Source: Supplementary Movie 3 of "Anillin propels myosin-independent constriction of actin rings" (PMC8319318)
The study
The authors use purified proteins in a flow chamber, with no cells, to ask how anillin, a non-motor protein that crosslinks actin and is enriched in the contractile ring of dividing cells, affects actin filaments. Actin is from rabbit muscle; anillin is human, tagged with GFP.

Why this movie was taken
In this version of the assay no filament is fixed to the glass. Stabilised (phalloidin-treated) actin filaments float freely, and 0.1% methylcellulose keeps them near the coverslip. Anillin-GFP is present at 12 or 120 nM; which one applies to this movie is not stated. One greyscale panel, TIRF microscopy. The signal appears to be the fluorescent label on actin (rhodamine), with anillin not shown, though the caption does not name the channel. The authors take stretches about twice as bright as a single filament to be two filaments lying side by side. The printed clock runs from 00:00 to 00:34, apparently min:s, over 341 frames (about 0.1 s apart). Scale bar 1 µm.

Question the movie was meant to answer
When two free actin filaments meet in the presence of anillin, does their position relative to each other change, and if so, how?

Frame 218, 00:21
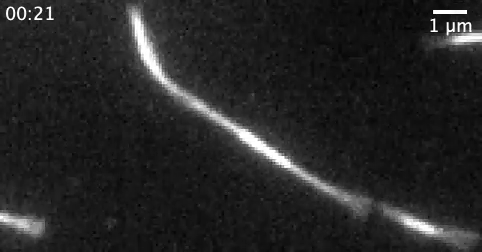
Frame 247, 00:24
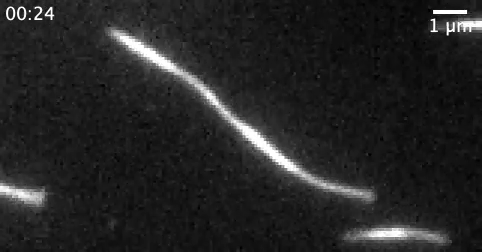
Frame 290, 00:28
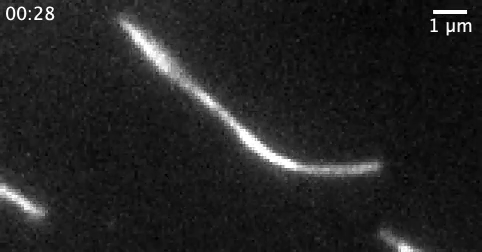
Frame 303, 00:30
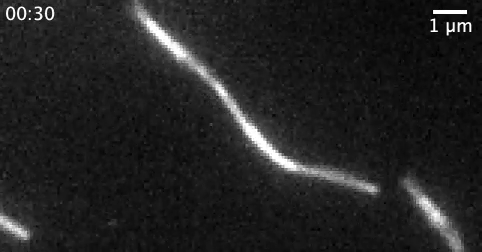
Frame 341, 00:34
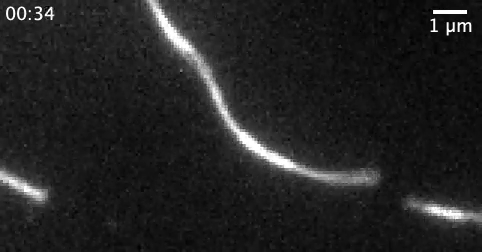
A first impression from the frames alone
The held overlap also stops moving relative to the glass, so the hold may be a surface catch and not friction within the overlap. Seen: in the sampled frames from about 00:24 to 00:34 the doubly bright overlap stays in nearly the same place, to roughly 0.2-0.3 µm. Its tilt also varies little. Over the same time the older end swings by micrometres and leaves the field, and the neighbouring pair wanders by micrometres. Earlier, around 00:08-00:18, the overlap tilted from one side to the other, although its centre already wandered less than the ends. Established: TIRF favours objects at the glass, and incidental adsorption is common even when no filament is deliberately anchored. Inference: if the overlap region, or both filaments near it, has stuck to the glass, sliding would stop at any overlap length. The notes credit the hold to accumulated bridges or a chance pause and do not consider this. The middle of a long chain moves less than its ends anyway, so part of the stillness is expected.

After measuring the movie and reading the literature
One "free" actin pair was pinned early
In the single filmed event meant to show two freely floating actin filaments sliding together, the pair is held at one fixed spot from about 4 seconds after contact, yet the filaments slide past that spot for about 15 more seconds before stopping, so the catch is real but its presence alone does not explain the stop.

What could not be tested comes first: this is one sliding event, no second movie of free pairs with anillin exists, and the anchor itself is not visible.

The reader saw the new overlap stay put after about 24 s and asked whether a surface catch, not friction, stopped the sliding. I traced the chain in every frame and looked for a point that does not move.

There is one. Before contact no point was steadier than about 130 nm. At frame 86, about 4 s after contact, the chain's distance from pixel (284,162) fell from 137 to 33 nm, then to 8-24 nm in all but one later block. Raw pixels without tracing give 7-25 nm there and 65-142 nm 20 pixels to either side. The spot lies three-quarters along the chain, not in the middle where a free chain would be quietest. A static speck excludes drift. In the no-anillin movie 0 of 212 persistent points was this steady over 10 s, although this chain pasted into that movie was recovered in 119 of 120 trials. That is one field, so it does not show that anillin is the cause.

The pair filmed as "free" is therefore pinned, presumably to the glass. But the pin came about 15 s before the stop, while the overlap grew from under 1 to 2.1 µm, and it was as tight during late sliding as in the hold. Both filaments shifted lengthwise past it by about 0.4 µm, one after the other. So the presence of the catch did not stop sliding.

Some results go the other way. The stop is more abrupt than an exponential approach, which would predict 2.6 µm. Tilt and centre motion decline with time. In the hold both filaments are still at the pin. A late second grip remains possible, and I give it 20%. Two other overlaps keep their length while wandering, but may be fully overlapped short filaments.

The paper says no filament was immobilised and explains the plateau by friction. Fig. 1k,l appears to be this event and plots only lengths. Two further unfixed pairs in Fig. S1d,f change place between tiles, so lasting pinning is probably not general. Glass sticking as a cause of occasional stalls is an established caution. What is new is small: this exemplar slides past a tether. Its overlap growth stands; it should not be used to infer the drag or mobility of two free filaments. Many pairs, with anillin-GFP imaged at the pin, would be needed to go further.

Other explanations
(a) The catch stopped the sliding (the reader's idea). For: both filaments are lengthwise still at the pin after 240, and the stop is abrupt. Against: pin came about 15 s earlier and was equally tight during sliding. 20%.

(b) Free-chain middle looks still. Against: off-centre, 7-25 nm, abrupt onset, no such point in 212 no-anillin points. 2%.

(c) Internal plateau (friction or crosslinker equilibrium), catch a bystander. For: the paper's plateau near 2.1 µm lasting to 200 s (Fig. 1m); two other overlaps in view keep constant length while wandering (old one about 2.2 µm; neighbour 1.14 ± 0.07 µm). Against: abrupt stop; those two overlaps were never seen sliding and may be fully overlapped short filaments. 60-65%.

(d) Chance pause within 10 s; earlier pauses and a reversal occur. 15%.

(e) Drift or registration: excluded by the static speck and wandering neighbours.

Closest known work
Nearest: PMC6200392 (opened), PRC1/Kif4A microtubule sliding: rare (5%) premature stalls "may arise from non-specific sticking to the glass coverslip". Same: surface sticking proposed as a cause of stalls. Differs: motor-driven, deliberately fixed microtubules; in the passages read the sticking is not tracked.

PMC8319318 (source, opened): same event; treats both filaments as unattached and the plateau as internal.

PMC12402178 (opened): anillin slides actin on surface-fixed microtubules to maximise overlap; no surface catch in the passages read.

Left as new: in this one published event, a tracked lab-fixed pivot that filaments slide past. The eight literature searches found no paper describing it.

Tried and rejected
- Stillness starting with the hold: rejected; same point fixed from about frame 86.
- A rigid weld to one filament: disfavoured by the 0.4 µm shift.
- Free-chain geometry and drift: rejected.
- Equal pins in Movie 4: 0 of 212; three label-overlay hits were removed.
- Backsliding at pin onset: overlap dips from about 0.98 to 0.69 µm (frames 91-111) and construct length rises by up to about 0.35 µm, but unevenly; local correlation is only -0.45 (frames 81-120, n = 40) against -0.92 over the movie. Not claimed.
- Movie 5 opened, not analysed.

